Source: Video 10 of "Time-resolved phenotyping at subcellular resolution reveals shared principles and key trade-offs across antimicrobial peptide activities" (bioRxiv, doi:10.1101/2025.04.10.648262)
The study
The authors use time-lapse fluorescence microscopy to follow how natural antimicrobial peptides and synthetic mimics act on E. coli, in sparse cells, dense populations and biofilms.

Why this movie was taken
It is part of the basic description of the biofilm assay, with no peptide added. E. coli ATCC 25922GFP, a clinical isolate carrying a GFP plasmid, grew on glass in a static chamber well for 3 h at 37°C; unattached cells were washed off and imaging began. Green is GFP (cells). The dark red to yellow-white scale is EbbaBiolight 680, a dye that lights up on binding bacterial amyloids such as curli and certain matrix polysaccharides. Images are 3D renderings of deconvolved widefield z-stacks (0.6 µm steps). Left: side views, GFP above, EbbaBiolight 680 below. Middle: GFP top view. Right: EbbaBiolight 680 top view. Colour bars give intensity (a.u.). One stack per 30 min; printed clock 00h 00m to 23h 00m. Scale bars 20 µm.

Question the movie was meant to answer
How do the cells and the extracellular matrix signal change over time and space in an untreated biofilm under these conditions?

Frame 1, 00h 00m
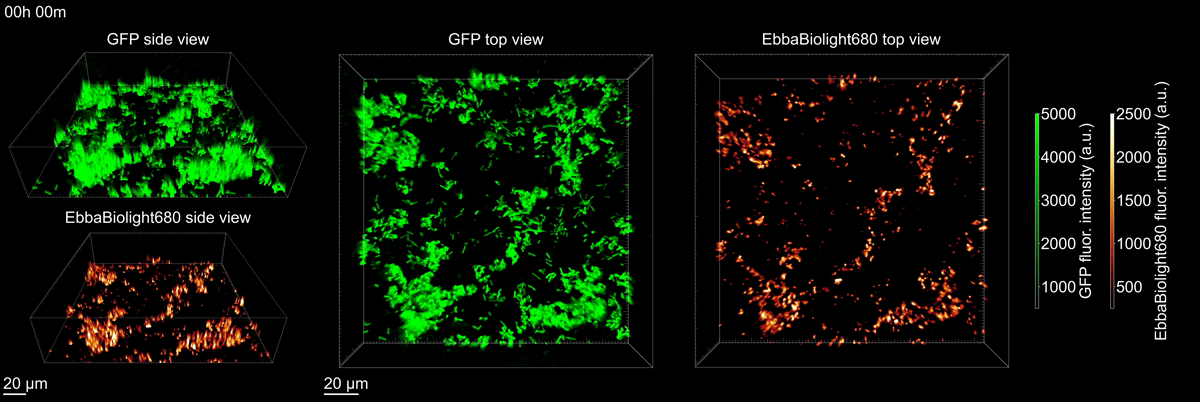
An *E. coli* biofilm is a surface community in which rods attach to glass, divide, and hold one another in place with secreted matrix. In *E. coli* generally, that matrix can include curli, amyloid fibres of CsgA that assemble on the outer membrane, and cellulose; both are usually promoted by CsgD and cyclic-di-GMP as growth slows. Many laboratory strains make little curli at 37°C, but some clinical isolates do. Here GFP reports the cell bodies and EbbaBiolight 680 reports amyloid or certain polysaccharides, without telling them apart. With no peptide added, the movie asks how cells and matrix develop in a closed well where nutrients and oxygen can run down.

After 3 h of attachment and washing, the community is young and patchy. Single rods and small groups lie scattered between dense, multicellular clusters, with much glass still bare. Clusters probably combine daughters that stayed together with cells that arrived already aggregated. Matrix-associated signal is already present, but as separate bright spots concentrated in the larger clusters, while many lone rods have little or none. Either crowded cells make more matrix, or matrix-bearing cells stick together better; one frame cannot decide. The clusters rise above the glass, although axial blur in widefield stacks exaggerates their height.

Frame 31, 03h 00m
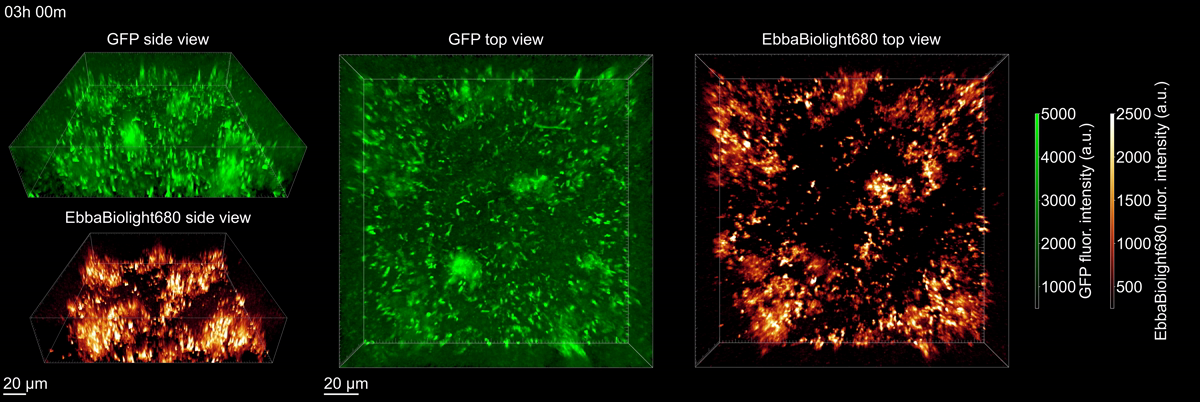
The clusters build matrix in place while GFP falls across the attached population. EbbaBiolight 680 signal nearly doubles at sites that were already dense at 00h, and brightens and merges around them, leaving much of the glass between them unlabelled. This favours local matrix production, without excluding selective adhesion; slow dye uptake could also contribute. The clusters also reshape: a band of cells near the centre gives way, between 1h and 1h 30m, to a compact cluster and smaller groups.

GFP in the dense clusters drops by more than half by 2h, and single rods dim too, by roughly a third. Growth probably dilutes it: in a sister well of this study, GFP stopped falling once Tur1A blocked growth, so bleaching is an unlikely cause. Oxygen shortage in crowded areas may add to the loss by slowing chromophore maturation. Rods in the most open glass thin out by about half, so many have probably left or joined clusters.

From 2h 30m this reverses. Small bright rods appear between the clusters in about twice their former number, a compact bright aggregate arrives within one 30-minute interval with only modest matrix signal, and a diffuse GFP haze fills the volume by 3h. Cells multiplying in the liquid or shed into it probably account for this. Lysis is a poor explanation, since a second untreated well shows almost no SYTOX Orange uptake.

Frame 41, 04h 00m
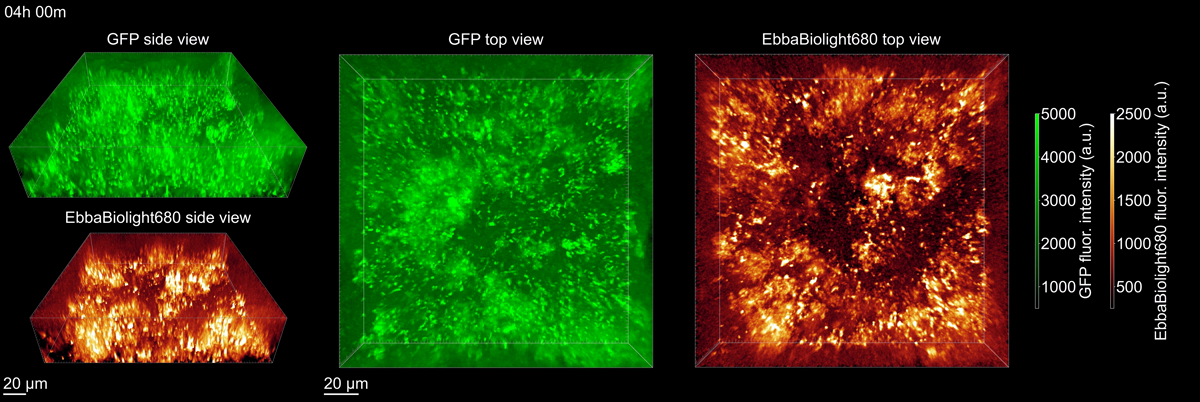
The anchored clusters keep adding matrix signal while the cell population around and above them expands. Matrix-rich patches keep their 03h positions, so this material is firmly held to the glass, but they brighten by about a fifth and gain a diffuse halo by 3h 30m. GFP rises almost everywhere: rods fill the gaps by 3h 30m, then haze thickens and partly veils them by 04h. Unattached cells are probably multiplying in the still liquid and settling, since the wash removed only the earlier ones.

EbbaBiolight 680 now gains its own volume-wide haze, appearing after the GFP haze and leaving the central gap darkest. Suspended cells or shed fragments carrying dye-binding material could cause this, as could out-of-focus light; it need not mean new matrix on the glass.

GFP-bright aggregates come and go. The compact one lasts from 2h 30m to 3h 30m and no longer stands out clearly at 04h, while several others appear at 3h 30m and most are gone half an hour later, so they had probably not anchored firmly. A broad new mass appears at 04h with little matching bright matrix signal, suggesting a loose, matrix-poor aggregate.

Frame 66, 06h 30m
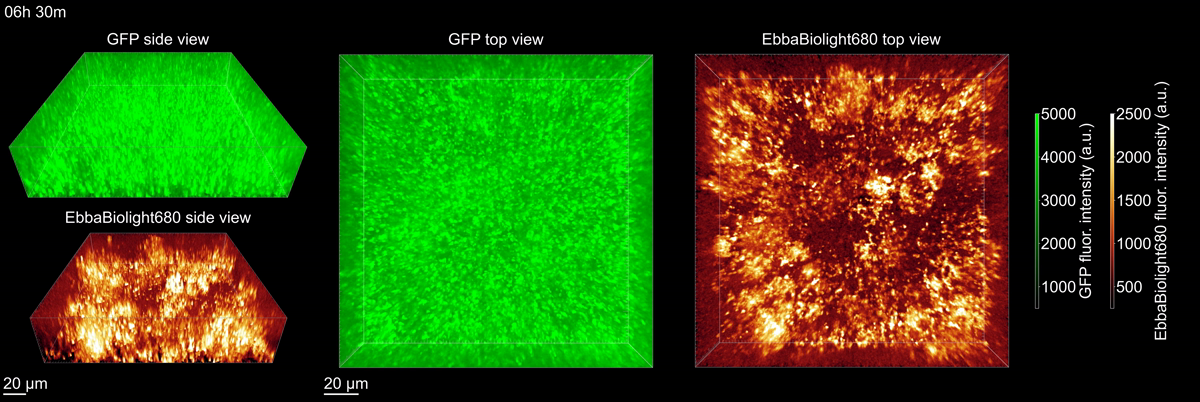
Cells now fill the volume far faster than matrix signal does. The broad GFP-bright mass shrinks sharply by 04h 30m, but a remnant stays at the same place until at least 05h 30m, with weak, diffuse dye signal beneath it, before the surrounding cells catch up. Part of that aggregate therefore probably spread or dispersed while part settled. GFP climbs steadily until 06h 30m, when a near-continuous carpet hides the original clusters and the side view glows throughout its depth. Division and settling probably both contribute, as could brighter individual cells: when growth slows, stable GFP is diluted less. Out-of-focus light exaggerates the filling. This general rise argues against oxygen shortage blocking GFP maturation across the whole volume so far.

EbbaBiolight 680 patches keep their positions and brighten slightly. The gaps gain a low background and scattered specks, mostly by 05h, but remain less than half as bright as the clusters. The newcomers therefore probably carry less dye-binding matrix than the founders, and the older deposits are neither visibly spreading nor dissolving. Elsewhere, suspended cells of this species and strain number gave little EbbaBiolight 680 signal (PMC12494981), which fits. Limited free dye could also hide new matrix.

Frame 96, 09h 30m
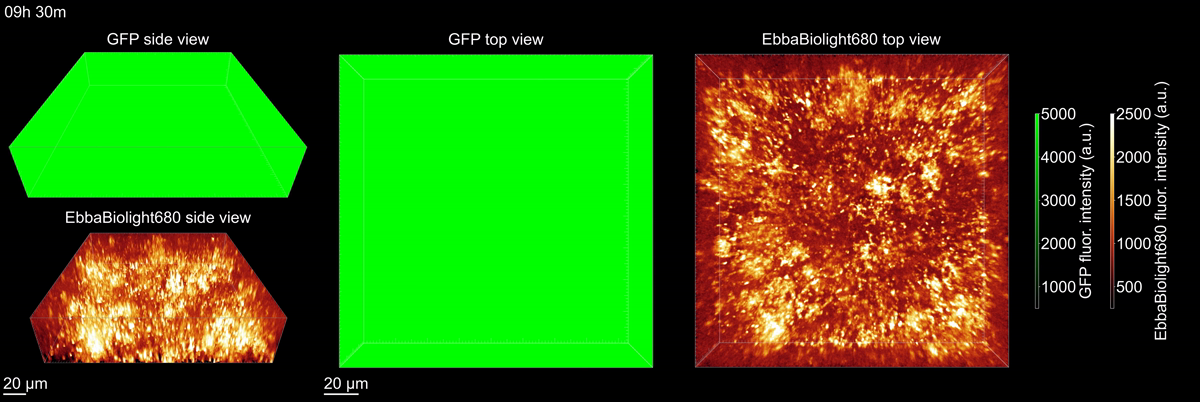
The population keeps accumulating GFP until it outruns the display scale, while the old matrix framework stays in place. GFP rises at every time point and faster towards 08h, and the edges of the field are the last to fill before everything saturates at 09h. More cells, more GFP per cell as growth slows, and overlapping out-of-focus light probably all contribute. The rise implies that enough oxygen remained for the chromophore to mature in at least part of the population. From 09h, GFP can no longer show cell arrangement or further growth.

EbbaBiolight 680 patches hold their positions and brightness. Meanwhile the gaps brighten steadily, by about a third over these three hours, and from about 08h their small specks become somewhat brighter and more frequent. Some newcomers may therefore be making or bringing matrix. Dye redistribution, scattered light or slight GFP bleed-through could also raise the background, but would less easily explain the discrete specks. Bleed-through was probably small early on, when many well-lit rods carried little dye signal, but its size beyond the GFP scale is unknown.

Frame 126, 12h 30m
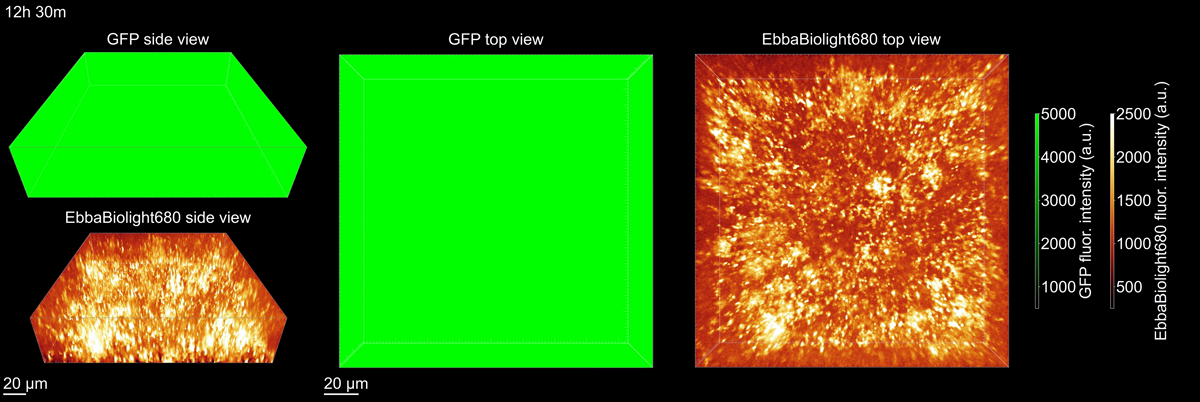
The old matrix framework is stable, while dye-associated signal rises in the space between and above it. The brightest EbbaBiolight 680 clusters, and even a thin strand between two of them, keep their positions and form for three hours, so this material remains anchored, with no visible dispersal. The background gains at every time point, by about a quarter in all, while the clusters gain only a few per cent.

The rise reaches the central gap and the margins alike, with no front spreading from the old patches. Suspended or newly settled cells are therefore probable sources: in many *E. coli*, slowing growth favours curli production, and thin dye-binding material on crowded cells would look diffuse. A sharper step between 11h and 11h 30m lifts clusters, gaps and margins together; a change in illumination or focus could do that as easily as new matrix. A smooth, field-wide rise also fits GFP bleed-through, scattered light or unbound dye, so it is weaker evidence for new matrix than the discrete specks. GFP stays off scale throughout, so whether the population is still growing cannot be judged.

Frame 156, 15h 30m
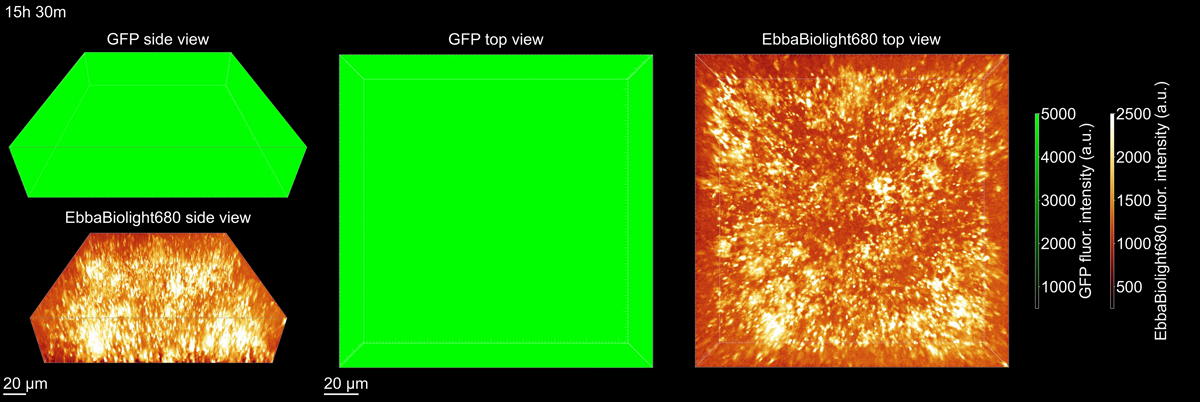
The biofilm is still a fixed framework, and dye-associated signal keeps building slowly around it. The main EbbaBiolight 680 clusters hold their positions and outlines, and many brighter specks between them can be found again at successive time points. That material is therefore held in place, by attachment or by tight packing, with no sign of dispersal.

The gaps brighten at a slow, nearly constant pace throughout these three hours, by about a tenth. The clusters gain more slowly, so the central gap now contrasts less with them.

Crowded, probably nutrient-limited cells may be adding thin curli or polysaccharide; in many *E. coli*, RpoS and CsgD promote this in stationary phase. Slow dye penetration, scattered light or GFP bleed-through could produce the same haze. The brightest spots within clusters already reach the top of the display scale, so gains there are hidden, but most cluster area lies below it and does brighten slightly. Off-scale GFP still says nothing about growth.

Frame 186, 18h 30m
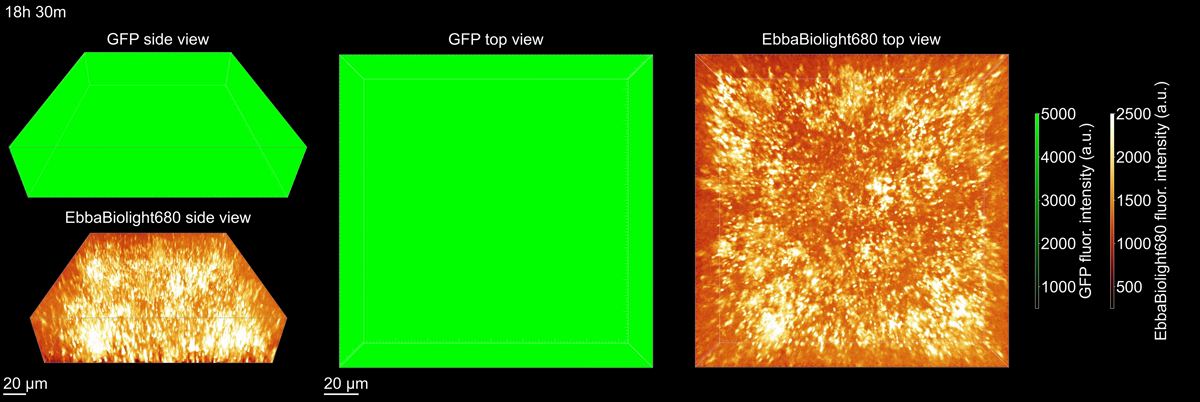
The biofilm has settled into a slow, late phase in which its architecture no longer changes visibly. The EbbaBiolight 680 clusters, including the compact one near the centre, keep their places and outlines throughout these three hours, and many specks around them stay recognisable. Cells and matrix there are evidently packed or bound too firmly to rearrange, and no region empties as it would if part of the community dispersed.

The only clear trend is a further small, steady rise in dye signal, by roughly 8% between the clusters and about 5% within them. Because old clusters and gaps rise together while few new bright deposits appear, thin material added across the community, continued dye binding or optical background are all possible. Only the brightest spots in the clusters are off scale, so most of the cluster area can still report a gain. GFP remains off scale, so cell turnover inside the clusters could go unseen.

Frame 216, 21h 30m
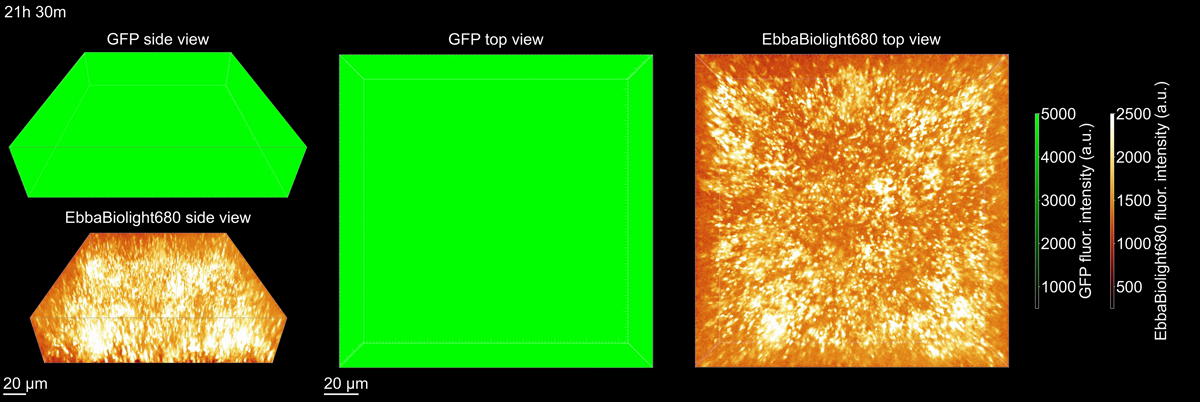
The biofilm keeps its architecture while dye-binding signal continues to build slowly between the old clusters. The main EbbaBiolight 680 clusters, including the compact one near the centre, hold their places and outlines, so even after almost a day without fresh medium there is no visible dispersal.

The gaps brighten at the same even pace as before, and granular signal blurs the boundaries between clusters and gaps. One small patch in the gap beside the central cluster also jumps at 20h and stays brighter than it was. A local, persistent gain like this is harder to explain by scattered light or GFP bleed-through than the general haze. It probably means cells there are adding matrix or gathering more tightly, or that dye is still reaching older material.

Slow gain is plausible for starved cells, since curli and cellulose need not be made by dividing cells. Off-scale GFP cannot show whether the cells are dividing or dormant. Widespread death is less likely, because in the study's other untreated well SYTOX Orange, which enters cells with broken membranes, stays dark at this age.

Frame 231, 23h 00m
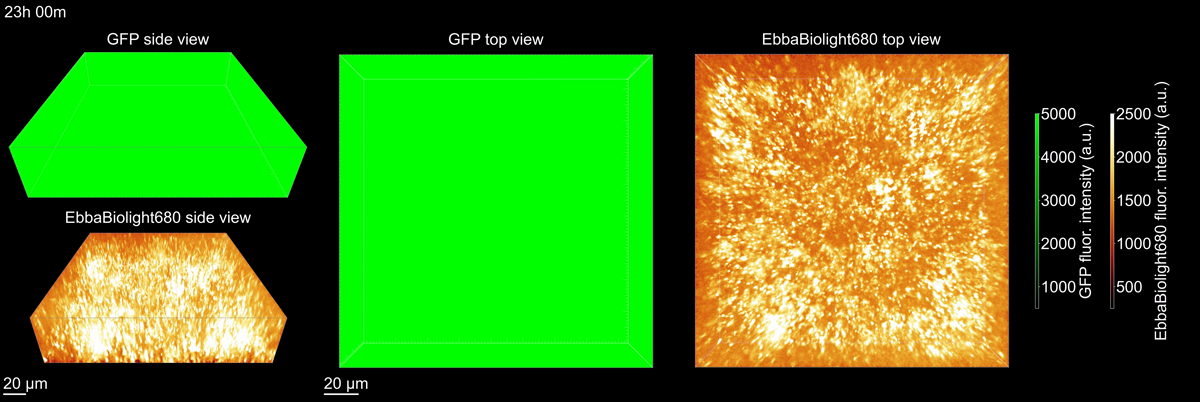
The biofilm ends the movie with its matrix framework intact and dye signal still rising slowly around it, at about the same pace as through the preceding night and with no plateau. The compact EbbaBiolight 680 cluster near the centre and the large outer clusters keep their places and outlines to 23h. The gain over these 90 minutes is only about 3-4% in the gaps, so it says little alone, but it continues a long, regular trend.

Over the whole day, the sites that became matrix-rich in the first three hours remained the strongest, while cells and weaker dye signal later filled the space around them; the clusters fall from about three times the gap signal at 04h to 1.3 times at 23h. Early clusters therefore probably set the lasting architecture, and starvation in the closed well triggered no visible dispersal. The later, diffuse gain may be thin curli or polysaccharide on crowded cells, but optical background remains possible. With GFP off scale since 09h, late growth and dormancy cannot be told apart; mass death is unlikely, given the dark SYTOX Orange channel in the study's other untreated well.

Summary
An untreated *E. coli* biofilm builds on cells held to glass and to one another by matrix, while unattached cells multiply in the still liquid and can settle. At 00h, patchy clusters already carried spots of EbbaBiolight 680 signal, reporting amyloid-type fibres such as curli, or certain polysaccharides. By 03h, this signal had intensified and merged at those sites. GFP meanwhile fell by more than half in the dense clusters by 2h and less in single rods, many of which left the open glass. From 2h 30m, GFP-bright cells, then haze, spread between and above the clusters. Cells formed a near-continuous carpet by 06h 30m, and GFP exceeded the display range from 09h, probably through more cells, more GFP per cell and overlapping out-of-focus light. The matrix-rich patches kept their places to 23h. Weaker dye signal entered the gaps from 3h 30m and kept rising to the end, with one sharper, field-wide step at 11h–11h 30m. The early clusters therefore probably set the lasting architecture, and no visible dispersal followed in the closed well.

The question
Partly answered. Matrix signal is the clearer half: it starts as spots in clusters (00h), strengthens there by 03h–04h, and stays anchored while weaker signal fills the gaps (12h 30m, 18h 30m, 23h). The location and persistence of the bright patches are well supported. The gap signal rises slowly without a plateau, but is not clearly new matrix, because dye uptake, scattered light or GFP bleed-through could contribute. Only the brightest spots exceed the dye display limit. Cells spread from scattered clusters (00h) throughout the volume (04h–06h 30m), but saturated GFP hides their arrangement and growth from 09h. True thickness is also uncertain, because widefield blur stretches the signal vertically. This is one field, although a second untreated well (Video 11) shows the same GFP dip and overgrowth, with almost no SYTOX Orange uptake.

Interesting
1. Clusters lose GFP over 00h–02h while gaining dye signal. Growth probably dilutes it, because in a sister well GFP stopped falling once Tur1A blocked growth (Video 15); this also makes bleaching unlikely. Local oxygen shortage or plasmid loss may add to it. I am confident of the dimming and fairly confident that it needs active cells. An oxygen sensor, an oxygen-independent fluorescent reporter and a chromosomal GFP would separate these.

2. The early matrix pattern persists although cells later fill the gaps. The first clusters may act as a lasting scaffold, with latecomers making less matrix. Persistence is clear; the difference between cells is moderately likely, since early dye depletion could mimic it. In another clinical *E. coli*, EbbaBiolight 680 signal depended on curli (PMC11305213). Adding fresh dye late, a *csgBAC* reporter, and *csgA* and *bcsA* mutants would test this here.

3. GFP-bright aggregates with little matching bright dye signal appear from 2h 30m. Several last less than an hour; a compact one lasts about an hour; a broad one seen at 04h shrinks but leaves a remnant to at least 05h 30m. They may be loose clumps, only some of which anchor, for lack of matrix. I am confident of these lifetimes, but the cause is a guess. Faster confocal imaging, with adhesin mutants, could show whether they settle, drift away or break up.

